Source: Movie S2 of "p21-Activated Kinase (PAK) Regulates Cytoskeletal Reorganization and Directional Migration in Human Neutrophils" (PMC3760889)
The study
The authors purify primary neutrophils from the blood of healthy donors, expose them to the bacterial chemoattractant peptide fMLP, and use drugs against PAK, Rac, PI3K and ROCK to test what these signals do in cell shape, adhesion and chemotaxis.

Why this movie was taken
It is the drug-treated counterpart of a vehicle (DMSO) control movie. The text cites it for neutrophils treated with the PAK inhibitor PF3758309 (10 µM in the matching figure, 15 min before the assay); the frames carry no treatment label. Cells sit on a fibronectin-coated coverslip inverted onto an Insall chamber, with fMLP (10 nM) added to the outer well to form a gradient; the gradient direction in the frame is not stated. Single panel, differential interference contrast (DIC), 40×, no fluorescent marker. Images were taken every 10 s; the printed clock (apparently h:min:s) runs from 00:00:00 to 00:14:50. Scale bar 10 µm.

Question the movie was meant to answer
How do the shape, spreading and movement of neutrophils treated with the PAK inhibitor change over time in an fMLP gradient, if at all?

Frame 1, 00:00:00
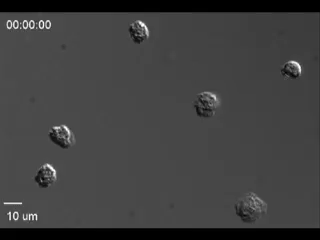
These are human neutrophils, fast crawlers that normally turn a chemoattractant signal into a front and a back. From other work, fMLP binds the G-protein-coupled receptor FPR1, and Gi signalling through PI3K and Rac drives Arp2/3-branched actin into a thin leading lamellipod. RhoA, ROCK and myosin II contract the rear, while integrins grip the fibronectin and must also let go. PAK, a kinase activated by Rac and Cdc42, sits between these modules and can influence actin turnover, myosin contractility and adhesion. With PAK presumably inhibited here, the experiment asks whether cells can still confine protrusion to one side, limit their spreading and move.

At the start, the six cells are at different stages of attachment. Four are compact, about 10–13 µm across, with the steep DIC relief of thick bodies; one of these, at the left, already extends a thin, organelle-free lamella along one side, probably Rac-driven actin protrusion. The central cell is lower and has a faint skirt, and the cell nearest the bottom is flattened to roughly 17 µm, its granular cytoplasm spread with no obvious front or tail. No cell shows a clear elongated, polarised shape. Whether that reflects PAK inhibition or merely recent settling, one frame cannot say, nor can it show migration.

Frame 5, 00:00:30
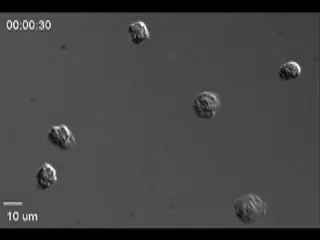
The neutrophils are rearranging their edges without going anywhere, so their actin machinery is active but is not yet producing net movement. The cell near the right edge fills the small ruffled protrusion on its lower-left flank with thick, granular cytoplasm, advancing that edge by only 1–2 µm while its opposite side barely moves. Actin probably pushed the protrusion out first and cytoplasm then flowed in, though a pressure-driven bulge is also possible.

The central cell loses the notch between its two lobes and becomes a rounder, slightly larger disc, as expected if its margin is adhering and spreading on several sides rather than at one front. The flat bottom cell also smooths its angular outline without polarising. In the left cell, granular material seems to extend into the formerly clear lamella.

Neutrophils in the study's DMSO control movie also shift by only about 1 µm in their first 30 s, so standing still at this stage is not a sign of PAK inhibition.

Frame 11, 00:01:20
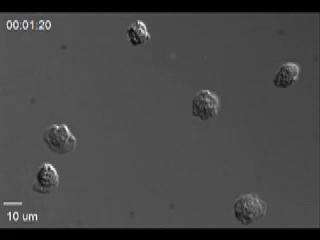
Protrusion now outpaces retraction, so several neutrophils are spreading rather than crawling. The cell near the right edge pushes its lower-left side out by about 4 µm while its opposite side shifts by less than 1 µm. It elongates to about 16–17 µm, and its thick, rounded rear flattens as granular cytoplasm moves forward. It now has a front but no released tail.

The upper of the two left cells widens by 2–3 µm behind a thin lamella that curves around its left and lower sides, while its thick ridges stay near the upper edge. Its lower neighbour extends a flat lobe from a stationary body, probably by Rac–Arp2/3 actin assembly. The bottom cell shows a clear lamella on its right without growing overall, and the top cell stays compact.

Neutrophils in the DMSO control movie spread just as much in this time, most of them enlarging their outlines by 30–50%. Ordinary early spreading on fibronectin is therefore enough to explain this, without weak rear contraction or poor integrin release under PAK inhibition.

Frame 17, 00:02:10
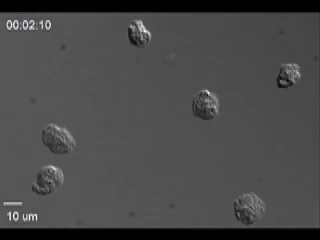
The neutrophils are still converting thickness into contact area, and the one cell that had begun to look polarised is losing its front. The lower left cell pushes its right margin out by nearly 3 µm, opposite the earlier lobe, which stays extended and fills with granular cytoplasm. Its tall body flattens, leaving two protrusions on different sides instead of one dominant leading edge.

The upper left cell barely enlarges. Its thick ridges sink away and granules occupy the formerly clear lamella, making a uniform, flat oval about 20 µm long. The bottom cell's clear lamella fills similarly. Probably actin-driven extension pauses while cytoplasm redistributes over an adhered base.

The cell near the right edge withdraws its lower-left side by about 2 µm and becomes more compact, so its apparent front was transient. That retraction also shows that local contraction or detachment still works, weakening a complete failure of either as an explanation. Neutrophils in the DMSO control movie have begun to move off by this time, shifting about 2–5 µm in these 50 s against about 1 µm or less here. Poorly sustained polarity under PAK inhibition is therefore becoming plausible.

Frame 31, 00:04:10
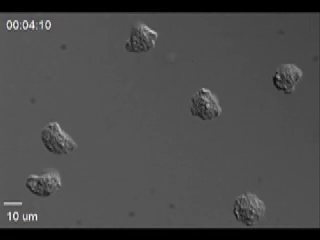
The late-starting neutrophils are catching up in contact area while the early spreaders level off, and none gains much distance. The top cell enlarges steadily, its outline growing by about 30% to roughly 17 by 18 µm. After about 03:20 it also flattens, with a thin skirt on its upper side and a lobe at its lower left. The cell near the right edge re-expands on several sides by a similar amount, so its earlier retraction was only a pause. The left cells and the bottom disc scarcely change in area.

The two left cells show that retraction still works locally. The upper one draws its upper-right margin inward until it is concave, yet its opposite edge hardly advances. The lower one pushes its older lobe about 3 µm further while its other side withdraws 1–2 µm, so its body shifts slightly. Actomyosin contraction probably pulls these edges in, uncoupled or only weakly coupled to a front.

Neutrophils in the DMSO control movie have left this phase and crawl 9–14 µm in the same two minutes, against at most about 4 µm here. Near-stationary spreading thus goes with the presumed PAK inhibition, probably through disturbed polarity or adhesion turnover, though each condition is only one movie.

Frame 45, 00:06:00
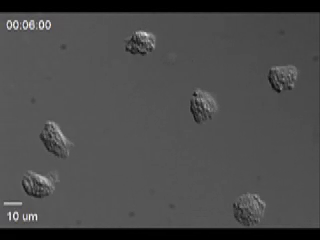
The neutrophils have largely stopped gaining area and now trade one edge for another, with retraction often leading. The top cell loses about 5 µm from its upper side, mostly within 40 s, while its lower edge gains only 1–2 µm. Such quick withdrawal probably needs actomyosin contraction and adhesion release, so neither is globally blocked.

The lower left cell advances its left margin by about 2 µm as its granular body withdraws from the opposite side, leaving a thin, ragged strip of membrane. The upper left cell narrows into an oblique form about 22 µm long, with a similar strip at its side. These strips are probably still-adherent membrane, pointing to slow local release, though weak ruffles are possible.

The cell near the right edge shifts 2–3 µm and the central cell elongates, but the bottom cell stays a flat disc. Over the same clock times, neutrophils in the DMSO control movie cover 4–12 µm and have given back much of their early spread area, often behind a short tail. The treated cells mostly keep their spread area, which fits poor front–rear coordination under presumed PAK inhibition better than lost contractility.

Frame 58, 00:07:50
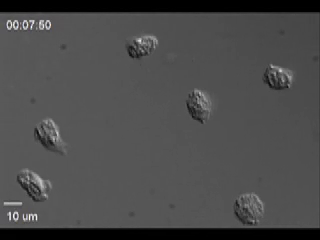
Some neutrophils are now holding a front and a rear long enough to creep. The upper left cell shows this best: its rounded, granular end advances about 3 µm while the opposite side narrows into a thin tail that shortens only slightly. Its side strip has become part of this tail, supporting the idea of membrane still held by integrins while actomyosin pulls the body away. The lower left cell advances similarly, and its ragged strip is drawn in several micrometres to a short, thicker lobe, so release is slow rather than absent.

The central cell and the one near the right edge shift about 2 µm the same way, the latter becoming thicker. This may be a directional bias, but the gradient direction is unknown. The top cell moves differently, withdrawing its upper edge as its lower edge advances, and the bottom disc stays put.

Even the best mover averages only about 2 µm/min, whereas most neutrophils in the DMSO control movie average 3–7 µm/min over the same interval. Polarity is therefore not abolished; slow rear release or weak protrusion under presumed PAK inhibition could limit speed.

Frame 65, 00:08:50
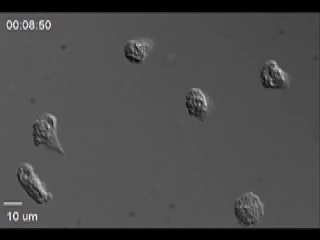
Rear release now looks like the slow step in these neutrophils, because fronts advance while the opposite ends stay tethered, so the cells stretch. The upper left cell pushes its rounded end forward about 3 µm in a minute and broadens at one flank, but its tail tip moves only about 1 µm. The cell grows into a tapered wedge roughly 24 µm long.

Its lower neighbour first draws in its side lobe, within about 20 s, then elongates into a narrow form about 25 µm long with a small knob at the rear. Resolving competing protrusions into one axis argues further against lost polarity.

The top cell's granular body shifts 2–3 µm away from a thin veil of membrane, and the cell near the right edge leaves a similar veil. Lying on trailing sides, these veils are probably adherent membrane being pulled thin rather than lamellipodia. Persistent integrin adhesion or weak rear actomyosin under presumed PAK inhibition could explain them.

The central cell barely creeps, and the bottom disc remains unpolarised.

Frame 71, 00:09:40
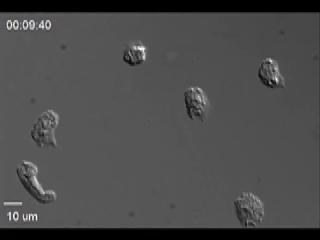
The delayed rears are now catching up in several neutrophils, so release is slow and episodic rather than blocked. The upper left cell's tapered tail barely shortens until about 09:20, then withdraws several micrometres in 20 s, leaving a broader, ragged rear while the front gains only 1–2 µm. This hold-then-slip pattern suggests actomyosin tension building until integrin attachments give way.

The top cell likewise draws in most of its trailing veil late in the interval, and its body becomes compact and steep in DIC, implying contraction with partial detachment. The cell near the right edge reduces its veil to a small point as its front creeps about 1 µm.

The lower left cell does the opposite: its rear knob swells into a lobe and extends about 2 µm while its front also broadens, leaving a narrow waist. My earlier view that it had settled on one axis was premature; a second protrusion, or cytoplasm squeezed rearward, now competes. Poor suppression of rear protrusion under presumed PAK inhibition could explain this. The bottom disc forms only small marginal lobes.

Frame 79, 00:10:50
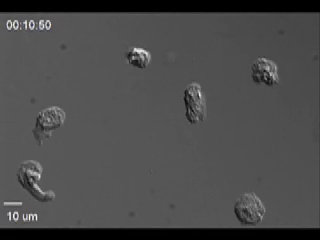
The upper left neutrophil completes a crawling step that separates its body from its attachments. It first extends a smooth, granule-poor lamella, advancing the front by about 4 µm, probably through Rac–Arp2/3 actin assembly. Mostly after 10:20, granular cytoplasm fills this lamella and the body rounds up, leaving a thin, ragged veil whose tip moves only 1–2 µm. Contraction can therefore move the body, while rear membrane probably remains held by integrins; slow detachment under presumed PAK inhibition fits better than absent protrusion or force.

The lower left cell broadens its front by about 3 µm as its rear lobe shrinks slightly, so the front is starting to win. Near the right edge, the cell advances about 4 µm and draws in its tail point after 10:20. The top cell pulls in more of its veil and stays compact, whereas the central cell stretches to about 22 µm and the bottom disc only rounds its margin.

The top cell still travels differently from the left and right cells, weakening the shared directional bias I suggested earlier.

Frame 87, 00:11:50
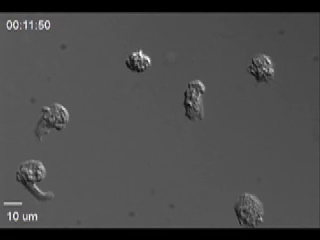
The left neutrophils now separate front from rear more clearly, but attachment still limits the step. The lower left cell gathers its granular cytoplasm into a broad front about 17 µm wide, and its rear lobe thins into a narrow tail. The front has won, as I expected, yet the tail end moves less than 1 µm. Contraction may drain this rear while integrins still hold it.

The upper left cell advances about 2–3 µm. Its front stays granular until about 11:30, then shows a smooth crescent, probably a new burst of Rac–Arp2/3 actin assembly, while the tail tip follows by about 2 µm. A small side lobe suggests that lateral protrusion is not fully suppressed.

Near the right edge, the cell moves 2–3 µm and pulls in most of its trailing lobes, so release can keep pace. The top cell creeps the opposite way with a small knob at its rear. The central cell turns a new front lobe sideways but barely travels. The bottom disc becomes oval with a ragged lower margin, possibly its first asymmetry.

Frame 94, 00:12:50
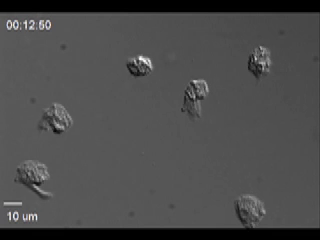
The central neutrophil now separates body from rear as the left cells did. Its granular cytoplasm drains into the sideways front lobe, which thickens into a rounded head, while the rear collapses to a thin, streaked membrane fan whose end moves less than 1 µm. Contraction probably drives this transfer, or the growing front pulls cytoplasm forward, while integrins still hold the rear.

Release varies between neighbours. The upper left cell absorbs its side lobe and withdraws its tail by about 5 µm, mainly after 12:10, as its front gains 2 µm. The lower left cell's tail thins to a cord with its tip nearly fixed, although its front broadens. Near the right edge, the cell advances about 4 µm and its rear follows by roughly 2 µm, leaving a small point. The top cell pulls in its knob by 12:10 and creeps about 2 µm.

The bottom disc tapers at its lower end, strengthening the case for late polarisation. At this stage neutrophils in the DMSO control movie crawl as compact cells with, at most, a short knob-like tail that follows the body. Presumed PAK inhibition therefore seems to delay polarity and loosen the coupling of rear to front rather than abolish either.

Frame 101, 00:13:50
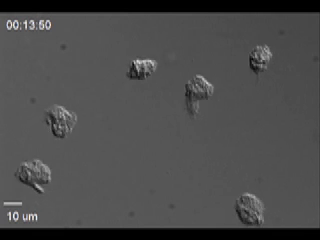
The neutrophils are now shortening their rears more than they extend their fronts, so adhesion release is catching up. The lower left cell shows this best: its cord-like tail, nearly fixed before, shortens by about 5 µm, fastest after 13:30, while its front gains less than 1 µm. Contraction can therefore clear a long-held tether, probably once integrin attachments yield. The upper left cell also gathers its ragged rear by 3–4 µm, but a new side lobe competes with its front.

The central cell still lags behind. It builds a smooth frontal crescent by 13:20, probably Rac–Arp2/3 actin, then fills it with granules and gains about 3 µm, while its membrane fan narrows but its tip stays put. Near the right edge, the cell draws in its body, leaving a thin thread that is probably a retraction fibre. The top cell creeps about 2 µm and becomes a wedge.

The bottom cell loses its taper and rounds up around a small lobe, so I was too confident that it was polarising; its asymmetry may be transient.

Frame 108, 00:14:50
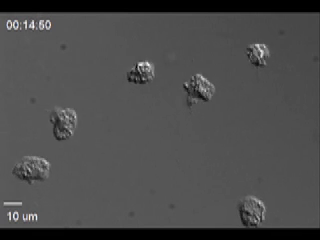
The remaining tethers are giving way, yet the fronts barely speed up. The lower left neutrophil loses most of its tail by 14:10, leaving a short point, and its front gains only about 2 µm. The central cell finally pulls in its membrane fan by 3–4 µm, mostly after 14:20, while its front advances less than 1 µm. Near the right edge, the cell draws its rear in by about 3 µm and becomes compact, still trailing a thin thread. Actomyosin tension probably strips the integrin attachments in each case.

My earlier view that rear release is the slow step now looks incomplete, because weakly sustained protrusion probably limits speed too.

The top cell thins its trailing corner, then absorbs it, creeping about 2 µm. The upper left cell mainly withdraws a side lobe. The bottom cell shifts 1–2 µm with a faint trailing skirt, possibly belated polarity.

By the end, these presumably PAK-inhibited cells polarise and contract, but coordinate spreading, protrusion and detachment slowly. In the DMSO control movie most adherent neutrophils crawl at about 3–7 µm/min along their paths, against 2 µm/min or less here, and one drew in a comparable tether in little more than a minute. The contrast supports a PAK role, within the limits of one movie per condition and one inhibitor.

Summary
Neutrophils crawl by coupling actin-driven protrusion to adhesion, actomyosin contraction and rear release; PAK can influence several of these steps. In this movie the six cells begin mostly compact and unpolarised. Between about 00:30 and 04:10 most flatten, extending lamellae on several sides while hardly travelling. By 06:00 protrusion and local retraction trade places, and from about 07:50 some cells hold a front and rear long enough to creep. Stretched tails and thin veils persist behind them, clearest at 08:50 and 11:50, probably where integrins still hold. Several are released late: the upper left cell's at 09:20–09:40, the lower left cell's at 13:30–14:10 and much of the central cell's by 14:50. Net displacement is roughly 24 µm for the top cell, 21 µm for the right-hand cell, 7–9 µm for the left and central cells, and about 2 µm for the flat bottom cell. Protrusion, contraction and release therefore all work, but are slowly and unevenly coordinated.

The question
Largely answered for shape, spreading and speed. Compact cells (00:00:00) flatten (02:10), several develop elongated bodies or tails (08:50, 11:50), and most tails then shorten, leaving broad or compact, irregular cells (14:50). Movement is slow, at most about 1.7 µm/min net, and the bottom cell scarcely leaves its place. Polarity arises late, differs between cells and is often unstable, but is not absent. The DMSO control movie starts the same way: its cells are compact, move about 1 µm in the first 30 s and spread as much by 01:20. It then diverges. Control cells crawl 9–14 µm between 02:10 and 04:10, against at most about 4 µm here, and by 06:00 they have given back roughly 15–45% of their peak spread area, while most treated cells keep theirs. Over the movie most control cells average about 3–7 µm/min along their paths, against 2 µm/min or less here. The treatment therefore goes with a failure to leave the spread phase promptly and to crawl, not with excessive early spreading. Limits remain: one movie and five or six usable cells per condition, treatment inferred from the text, and a single inhibitor that may have other targets. Chemotaxis cannot be scored without the gradient direction.

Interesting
The upper left cell repeatedly changes axis: its tail lies on a different side at 08:50 and 11:50, and its remaining veil on another at 14:50. The turning is clear; unstable front dominance is a guess, and a control cell also turns while crawling. Rac or PI3K biosensors in neutrophil-like cells, with and without inhibitor, could test it.

Neighbours travel different ways. The top cell's path diverges strongly from the right-hand cell's, although both cover more than 20 µm. This could mean poor gradient sensing, but control cells also set off in different directions, so divergence alone is weak evidence. I am sure of the paths, not the cause. Many tracks in a dye-calibrated gradient, against uniform fMLP and DMSO, would separate these.

Granular cytoplasm leaves rears before their membrane detaches, as in the central cell at 12:50, and tails then sometimes slip quickly. The lower left cell keeps its tail for about five minutes, whereas a control cell drew in a similar tether in little more than one. Contraction outrunning integrin release is plausible, moderately so. In other work, blocking myosin II or ROCK in human neutrophils also leaves long, unretracted rears [PMC9630475], so weak rear contraction is a rival explanation. Interference reflection and traction imaging, with integrin blocking or ROCK inhibition, could test it.

